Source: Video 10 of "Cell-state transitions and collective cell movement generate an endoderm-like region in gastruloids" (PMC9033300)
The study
The authors grow 3D aggregates of mouse embryonic stem cells (gastruloids) in Activin and FGF, with a pulse of the Wnt agonist Chiron from 48 to 72 h after plating, and use live imaging and staining to study germ layer formation. The caption does not restate the treatment for this movie; the text implies a pulsed aggregate.

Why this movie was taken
It is one of several two-photon time-lapses following cells and E-cadherin inside one aggregate. The cells carry E-cadherin-GFP (line E-cad-GFP/Oct4-mCherry). Left panel: sulforhodamine B (SRB), a dye added to the medium that marks extracellular space and so outlines cells; the medium is bright, and dead cells and small, probably vesicular, spots are also very bright. Right panel: E-cadherin-GFP in four planes 12.5 µm apart, superimposed in blue, cyan, magenta and green, so colour shows depth, not different proteins. Which plane each colour represents, and which plane the left panel shows, is not stated. Frames are 2 to 4 min apart in these experiments; the printed clock runs from about 84 h to 100 h. Scale bar 100 µm.

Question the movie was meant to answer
How, if at all, do the E-cadherin signal, the positions of cells and the shape of the aggregate change over this period?

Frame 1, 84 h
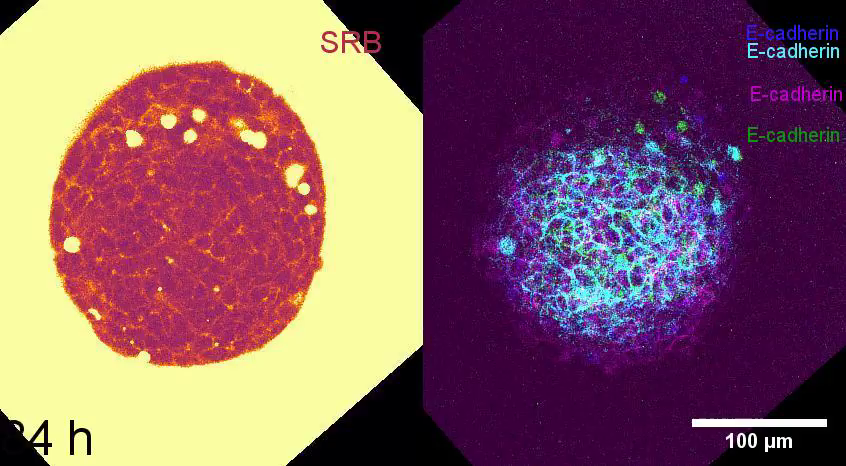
This gastruloid is a ball of mouse embryonic stem cells leaving pluripotency under Activin and FGF, probably after a Wnt pulse that ended about 12 h earlier. E-cadherin binds neighbouring cells together through calcium-dependent contacts linked to actin. In the embryo, Wnt and Activin/Nodal signalling drives cells at the primitive streak to lower E-cadherin and loosen as they become mesoderm, whereas definitive endoderm keeps or regains it. Cells that differ in adhesion can also sort or flow apart. The movie tests whether such differences reorganise the tissue and reshape the aggregate.

At 84 h the aggregate is compact and only slightly oval, about 200 by 220 µm, with no obvious elongation. E-cadherin is already unequal: a broad, off-centre domain carries a continuous membrane network, while the rim, and especially a thick cap on one side, has little signal. In that cap SRB shows more open space between cells, whereas the E-cadherin-rich region is packed more tightly, as expected if adhesion is weaker in the cap. Weaker signal at the rim could partly reflect imaging depth, but the lopsidedness suggests real patterning. Dead cells, filled with SRB, collect mostly in the cap and near the edge; the isolated E-cadherin-channel blobs there are probably also dying cells rather than junctions.

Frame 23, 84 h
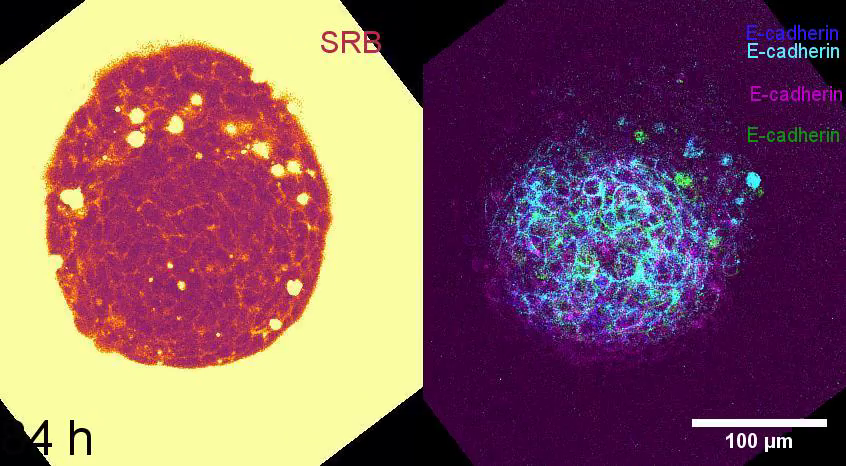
The gastruloid keeps its two-part organisation, and the contrast between the parts sharpens. In the SRB plane, the E-cadherin-rich cells now form a rounder, tightly packed mass with little fluid between them. The surrounding cap and flanks hold more extracellular dye, and their outer margin is rougher, with small notches. This fits strongly adhesive cells staying together while weakly adhesive neighbours loosen around them, probably the start of sorting. The E-cadherin network itself shows no clear overall gain or loss.

The aggregate lengthens by only about 15 µm, mainly at the cap, and widens slightly, so this is modest swelling or bulging rather than established elongation. Dead cells still lie mostly in the cap, many near its border with the compact mass. One bright, probably dying cell at the flank shifts from one imaged plane to another, then disappears from view, so cells or the whole aggregate are moving in depth. Part of the sharper boundary could therefore come from a slightly different section.

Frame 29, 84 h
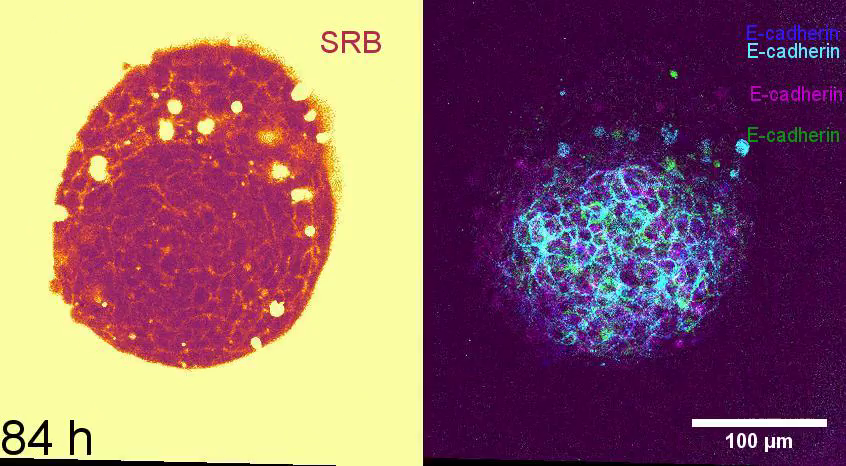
The gastruloid mainly turns as a body over this short interval, by about 20°, with little new shape change or sorting. The movie is counter-rotated to hold the aggregate's orientation, and this correction unwinds by nearly 40° and overshoots. Dead cells in the cap and on both flanks therefore seem to move around the centre by roughly 15°, opposite to the true turn; they largely keep their spacing, so the tissue probably carries them passively. Bright bodies in the E-cadherin planes do not clearly follow, which tumbling in depth or relative motion between layers could explain.

E-cadherin remains in a compact domain of closely joined cells, with no convincing overall gain or loss. Around it, some low-E-cadherin flank cells now look stretched parallel to the surface, perhaps accommodating the cohesive core, although a new section could also expose them. Notches beside the cap become rounded, SRB-filled bodies at the margin, either dying cells being expelled or pockets of medium. The aggregate's length and width barely change, though the cap looks more lopsided, so elongation is not yet established.

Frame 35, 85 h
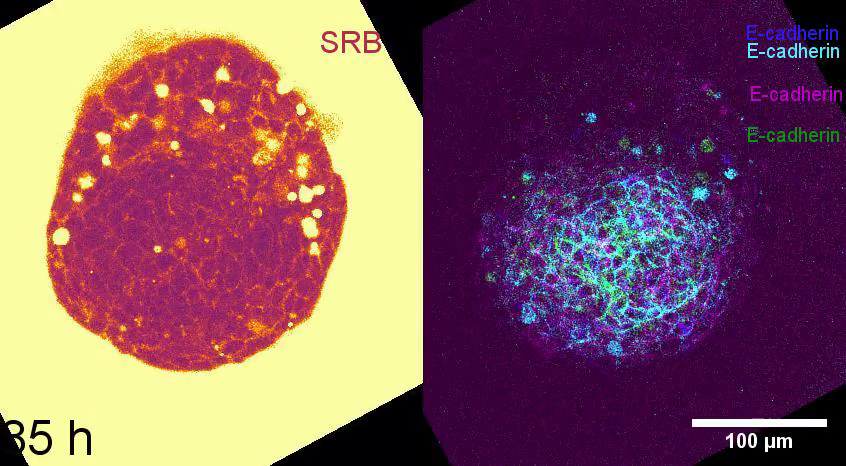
The gastruloid is mostly turning and tipping, bringing different tissue into the imaged planes, while its two-part organisation persists. The body turns back by about 25°, opposite to its turn just before, so it is rocking rather than rotating steadily.

A cluster of dead cells appears along one flank within minutes, halfway through the interval. Such sudden, simultaneous death is unlikely, so tipping in depth probably exposed cells that had already died. They still line the cap and its border with the cohesive core, suggesting that the compact tissue excludes them or that death is commoner outside it.

E-cadherin still joins the core, but its large outlines give way to a finer, patchier mesh, which a new section could explain without junction loss. The cap's SRB-outlined cells remain looser. The aggregate now looks slightly pear-shaped, about 10 µm broader around the core and narrower at the cap. Cohesive tissue rounding up could contribute, but the width steps up within minutes, so a new section is at least part of it.

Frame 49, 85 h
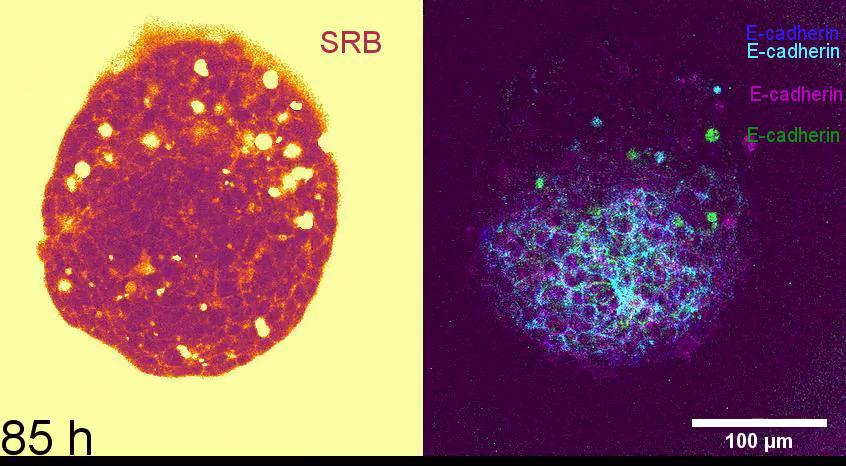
The gastruloid turns back by about 30° while its two-part organisation persists. The counter-rotation first increases slightly, then unwinds to almost zero over the second half of the interval, so the whole body is probably rocking freely in the medium rather than being turned by steady cell flow.

It also seems to tip in depth: a persistent, probably dying cell beside the core shifts between E-cadherin planes, and another at the core's edge fades from view. Large polygonal outlines return at that edge, supporting the view that the finer mesh partly reflected sectioning rather than lost junctions. The E-cadherin domain nevertheless begins to shrink at its cap side. E-cadherin also gathers into a star-like focus within the core. Cells may be converging there as a rosette, but a grazed membrane could look similar.

SRB now marks more small spots and open seams in the core, perhaps vesicles, debris or local loosening, though a new section could expose them. Dead cells still concentrate in the cap. The outline is more evenly oval, so the pear shape was probably partly sectional, and the aggregate lengthens by about 10 µm at unchanged width.

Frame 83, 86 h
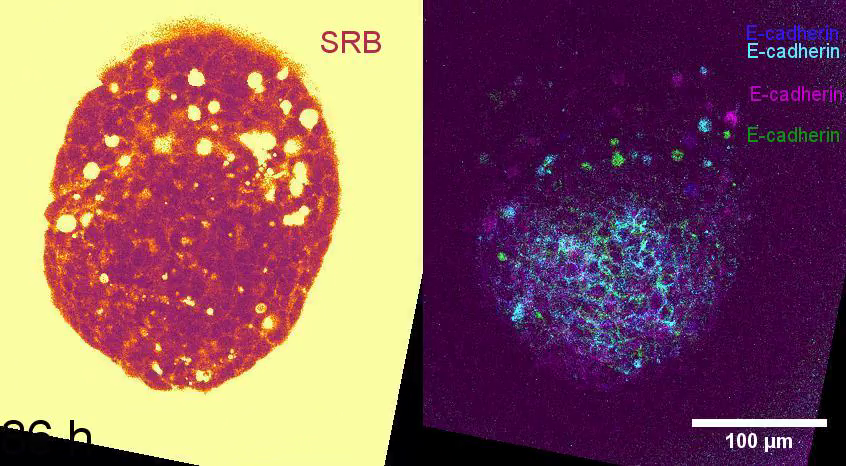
The gastruloid's dead cells now mark out the boundary between cap and core. SRB-filled bodies form an arc along that boundary, with a fragmented cluster at one end that grows over the hour to nearly twice its area, and bright bodies in the E-cadherin planes line up along a similar arc. Cohesive cells probably squeeze out dying neighbours, or debris collects where adhesion drops; local death is also possible. Because the cluster builds over many frames, a sudden tilt explains it less well, although repeated rocking continues.

The cap-side edge of the E-cadherin domain retreats by roughly 12 µm, consistent with the core compacting or losing E-cadherin at that edge. The aggregate lengthens by about 15 µm at nearly constant width, so it is becoming oval, though elongation is still modest.

The star-like E-cadherin focus quickly gives way to ring-shaped cell outlines, so it was not a lasting rosette. The network ends finer and dimmer, covering about a sixth less area than an hour earlier, and the core holds more small SRB spots, perhaps vesicles taking up dye. Because the loss is gradual and the bright bodies outside the core do not fade, uniform bleaching explains it poorly; real junctional loss is plausible, though depth may contribute.

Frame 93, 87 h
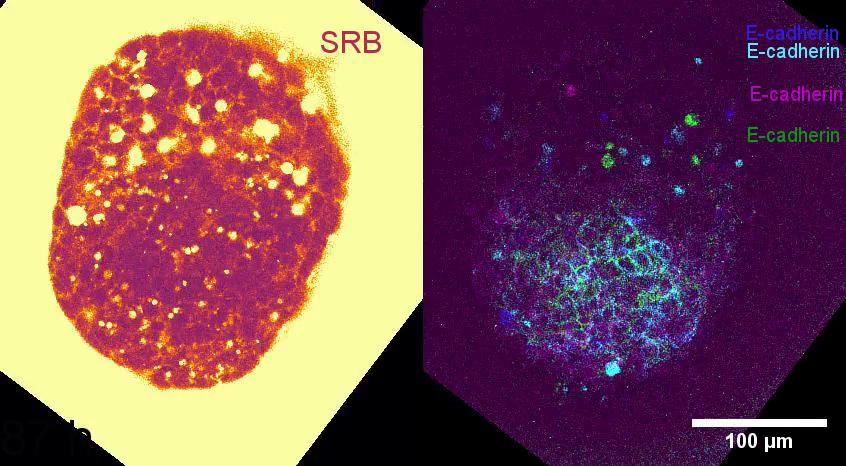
The cap loosens visibly as the core stays cohesive, strengthening the case for a real adhesion difference. SRB now outlines many cap cells as separate, rounded units with wide seams, and one flank becomes scalloped, whereas the core's centre remains tightly packed. At that flank, a dead cell that lay inside the margin ends continuous with the medium, perhaps being shed, though a tilted section could open the edge.

The dead-cell arc persists at the boundary, but the cluster at its end nearly halves within about ten minutes, as the body turns by roughly 25°. So sudden a loss suggests that part of the cluster left the section rather than dispersed. Small SRB spots become more numerous across the core, probably vesicles or fragments.

E-cadherin still joins core cells, with clear outlines toward one side while the opposite side thins, and its domain continues to shrink slowly. The late turn complicates the local pattern, because a flank pair of bright bodies fades with it, so the one-sided thinning is unproven as junction loss. Overall length and width barely change.

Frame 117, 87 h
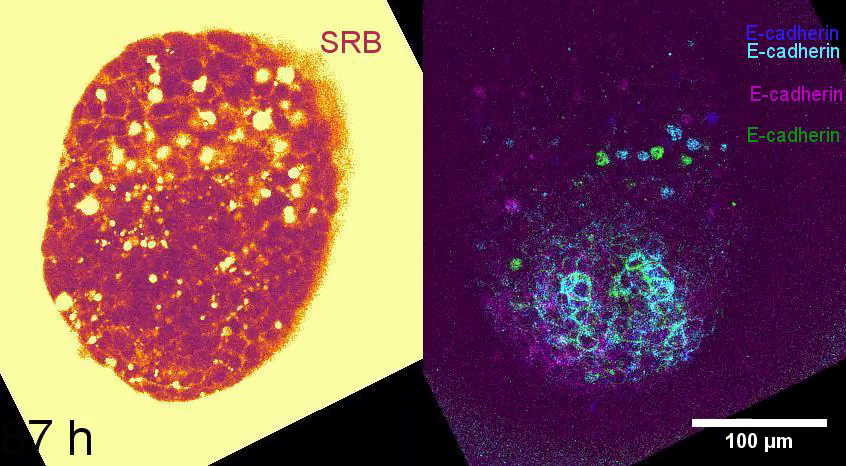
The E-cadherin-rich core breaks from a fairly even mesh into two groups of strongly outlined cells. A low-signal gap first opens near the core's centre, then widens as ring-like membranes brighten in the flanking groups. Because this builds over successive frames and more than one plane shows it, selective loss or regrouping of E-cadherin junctions is plausible; in other gastruloids, E-cadherin cells can fragment into islands. However, the body turns by roughly another 25°, so a new section remains possible.

The strongest E-cadherin also retreats by about 20 µm from the cap, while the row of dying cells stays at the boundary. The tissue between remains fairly compact in SRB and gains small bright spots, so dim E-cadherin there does not simply mean loose cells.

The scalloped flank smooths early, so that roughness was not lasting loosening. The gastruloid measures about 270 by 220 µm, a modest elongation since the start, though little is added now.

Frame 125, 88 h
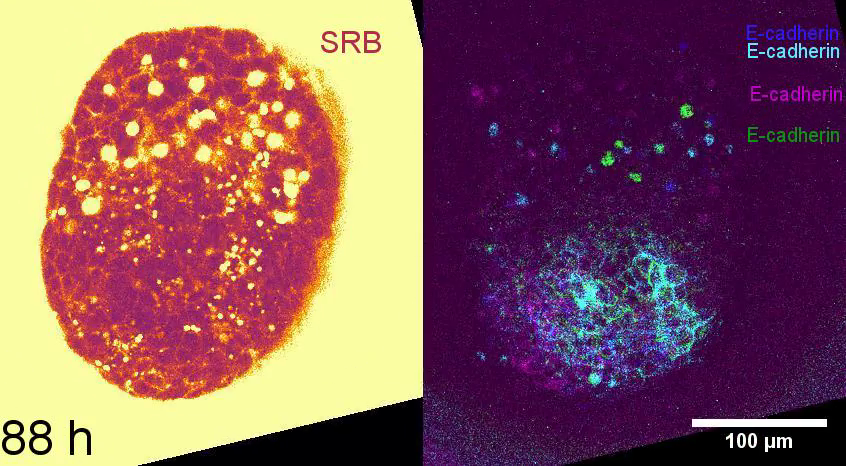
The cohesive core regains a more continuous E-cadherin network, so the two-group split I described was not lasting fragmentation. Early in the interval, the ring-shaped outlines in one group collapse into a star-like focus, which then persists while finer membranes fill the gap between the groups. Cells there may be constricting toward a shared point, as in a rosette, but the body turns by a further 10–15° in the same direction as before, and a new section could also produce this change.

Small SRB spots gather progressively into a dense cluster that overlaps the other E-cadherin-rich group laterally, though perhaps not in depth. They could be dye-filled vesicles, small fluid pockets between cells or fragments of a dying cell. Dead cells still lie mainly in the cap and its border, but bright bodies in the E-cadherin planes no longer form a neat row.

The aggregate's length and width barely change, so E-cadherin rearranges without further elongation.

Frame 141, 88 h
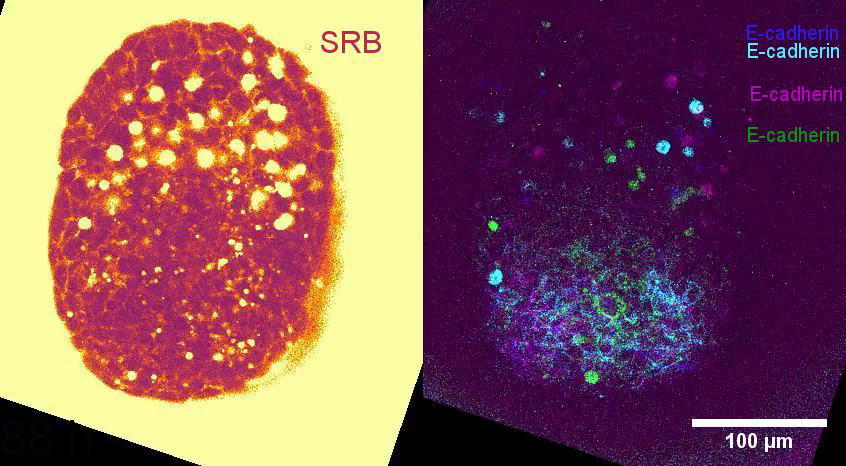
The gastruloid mostly tips and turns, and E-cadherin still joins the core cells in one domain. The body turns by roughly another 30°, fastest late in the interval and still in the same direction, so it is no longer simply rocking back and forth. Meanwhile, the star-like E-cadherin focus, a persistent bright body at the core's end and one in the cap's flank all change plane. The two core structures swap planes in the opposite sense to the cap body, as expected if one end rises while the other sinks.

The star focus opens into ring-shaped cell outlines, so it was not a lasting rosette. The strongly outlined group beside it fades into a finer mesh; a new section is a simpler explanation than junction loss.

SRB shows the dense cluster of small spots thinning and scattering, so it was not steadily accumulating, although some spots may have left the plane. Larger dead cells broadly keep their arrangement in the cap and along its border, where dye-filled seams remain prominent. Length and width change little, so there is no clear further elongation.

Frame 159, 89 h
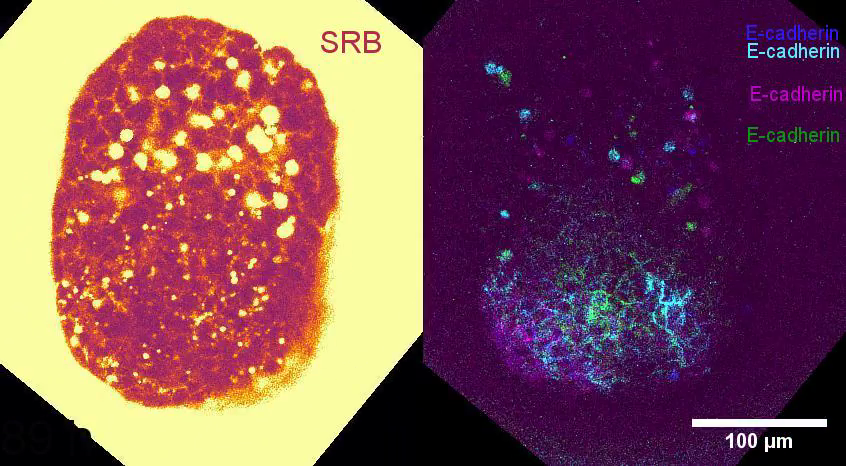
The gastruloid's cap loosens at its edge while the E-cadherin-rich core stays joined. SRB shows the cap tapering and becoming lopsided; late in the interval, one shoulder breaks into rounded lobes separated by dye-filled clefts. Weakly adherent cells there are probably rounding up, though earlier scalloping at a flank proved temporary.

Within the core, a ring of E-cadherin outlines near one flank gives way to a bright star with branching arms, which persists to the end. Cells may be drawing their contacts together as in a rosette, but earlier stars did not last. The body also turns about 20° further, and late in the interval a bright body at the core's end vanishes while one at its flank changes plane, so tipping could expose this focus.

Dead cells keep to the cap and its border, while small SRB spots scatter more widely through the core. The aggregate lengthens by only about 8 µm at constant width, too little to separate growth from a new section.

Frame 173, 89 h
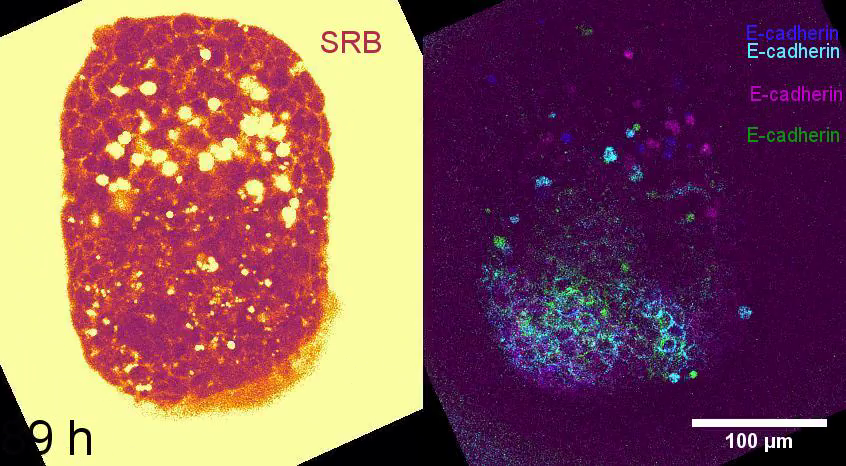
The gastruloid's cohesive core opens its star-like E-cadherin focus back into ring-shaped cell outlines, so this star was not a lasting rosette either. The focus first tightens, then opens by mid-interval. The neighbouring focus also resolves into rings, and the core ends as a honeycomb of joined cells with a dim gap separating the larger group from the smaller one near the flank. Because the star opens before most of the late, roughly 25° turn, local contact remodelling is possible, but a small tip in depth could do the same.

The cap's cleft shoulder smooths early, so its lobes were another temporary loosening or a sectional view. By the end the cap is broader and blunter and the flanks more parallel: the aggregate narrows by about 12 µm while lengthening by about 5 µm. That could be early convergence and extension, but a flank body changes plane during the late turn, so a new section may explain it. Dead cells still mark the cap–core boundary, crowding together along one flank.

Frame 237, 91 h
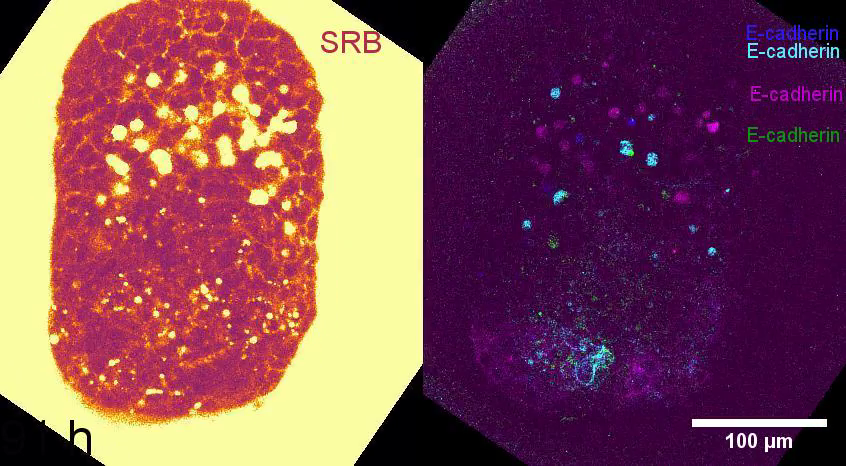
The gastruloid lengthens by roughly 20 µm at almost constant width, mostly early in the interval and perhaps slightly more than measured because the cap now meets the image edge. At about 310 by 200 µm it is clearly elongated compared with the start; tissue extension is plausible, though a fuller section could contribute.

E-cadherin's broad honeycomb shrinks progressively to one small group near the core's end. The flank group first forms a bright ring, then dims and changes plane. The remaining group tightens into rings and a star, ending as stretched loops. Cells may be losing junctional E-cadherin or concentrating it in an island, but shifts between planes in this group and in nearby dying bodies point to tipping during a turn of several tens of degrees. Cap bodies stay bright in their plane, so uniform dimming cannot explain it.

SRB shows that the core remains tightly packed despite the weaker E-cadherin, whereas the cap's cells gain clearer, wider seams. Dead cells still line the boundary.

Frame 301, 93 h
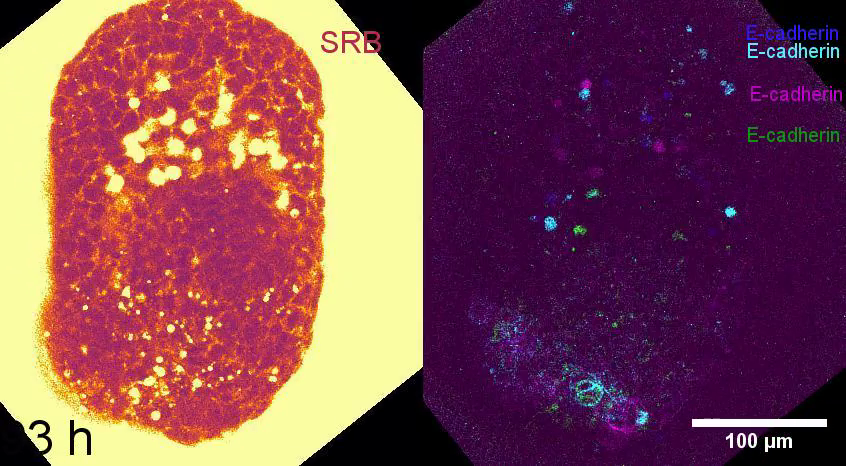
The gastruloid keeps elongating while strong E-cadherin becomes confined to the pole opposite the cap. That pole advances by about 15–20 µm and tapers with almost no change in width, giving roughly 330 by 205 µm, so tissue extension is increasingly likely, though tipping could contribute. E-cadherin ends as an oblique band from one flank to the tip. Its ring-shaped outlines persist throughout and span planes, making this group more durable than the earlier stars. In other mouse gastruloids the E-cadherin gene is among the markers of endoderm, which forms its own cluster (PMC13623378), so endoderm is a plausible but untested fate here.

Across the mid-core, E-cadherin's faint speckle thins, yet SRB shows a tightly packed dome bulging into the cap. Compactness therefore no longer tracks strong E-cadherin; another adhesion molecule may hold these cells. Bleaching alone explains this poorly, since cap bodies as a group stay bright although some dim, but depth may contribute.

Dead cells arch over the dome. One near the flank reaches the margin, opens to the medium and disappears, probably shed. Small SRB spots largely leave the mid-core and persist near the E-cadherin pole.

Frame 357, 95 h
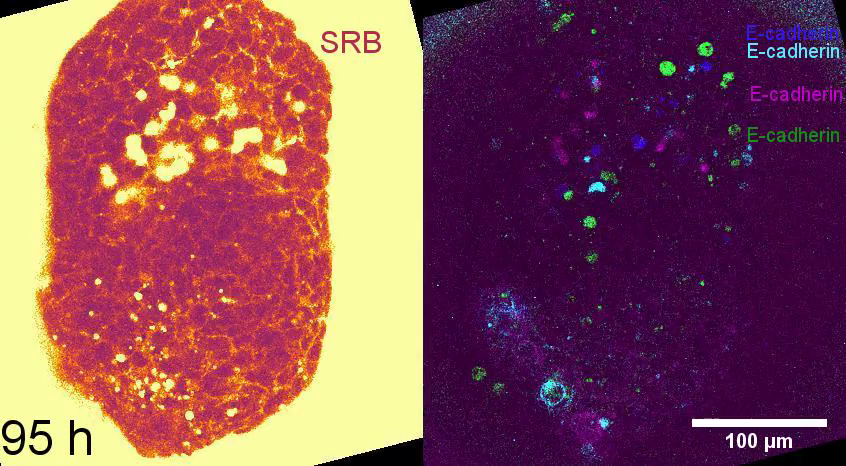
The gastruloid keeps its E-cadherin cells at the pole opposite the cap, strengthening the case for lasting segregation. Their weak band still runs from one flank to the tip, now at a steeper angle. Within it, clustered loops give way to one thin ring, which fades and then brightens late, about 25 µm closer to that flank. At about 20 µm across, the ring could enclose several cells or outline one rounded cell. Its dimming need not mean junction loss: the body turns by roughly 25°, mostly late, and bright bodies appear abruptly in one plane of the cap, as tipping would cause.

The pole tapers to an asymmetric point and advances about 10 µm, but width also rises slightly, so this adds little evidence for convergence; the cropped cap hides total length.

SRB seams progressively spread along the opposite flank beside the compact core, suggesting looser tissue there, though sectioning may contribute. Dead cells still arch over the core and gather into larger clumps, while small spots persist near the E-cadherin pole.

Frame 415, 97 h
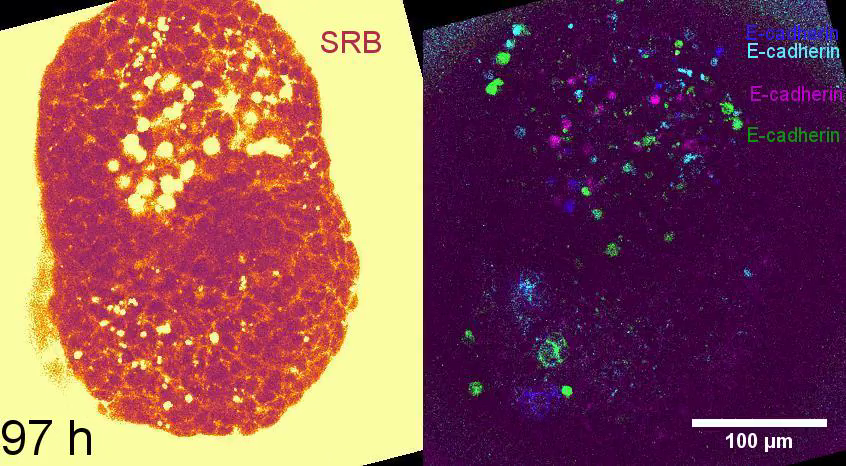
The gastruloid's E-cadherin pole rounds up, losing the taper I had read as progress toward elongation. The point shortens early and the end becomes blunt, retreating by about 15 µm while the core half widens by about 20 µm and bulges at one flank. Tissue may be relaxing or flowing sideways, but tipping probably contributes: the E-cadherin ring and the group nearest the tip both change plane, and a blurred shadow appears beside the opposite flank.

E-cadherin cells nevertheless stay together toward this pole. Their flank group, ring and tip group persist throughout, moving with the retreating end, so segregation outlasts the shape change. Membranes cross the ring at times, favouring a small cluster over one rounded cell.

Dead cells remain on the cap side, but their clumps resolve into separate rounded bodies that press beside the core's compact dome on one flank. Smaller SRB bodies multiply through the cap, and bright, probably dying bodies in the E-cadherin planes there roughly double, suggesting continued death or fragmentation, though a new section could expose some.

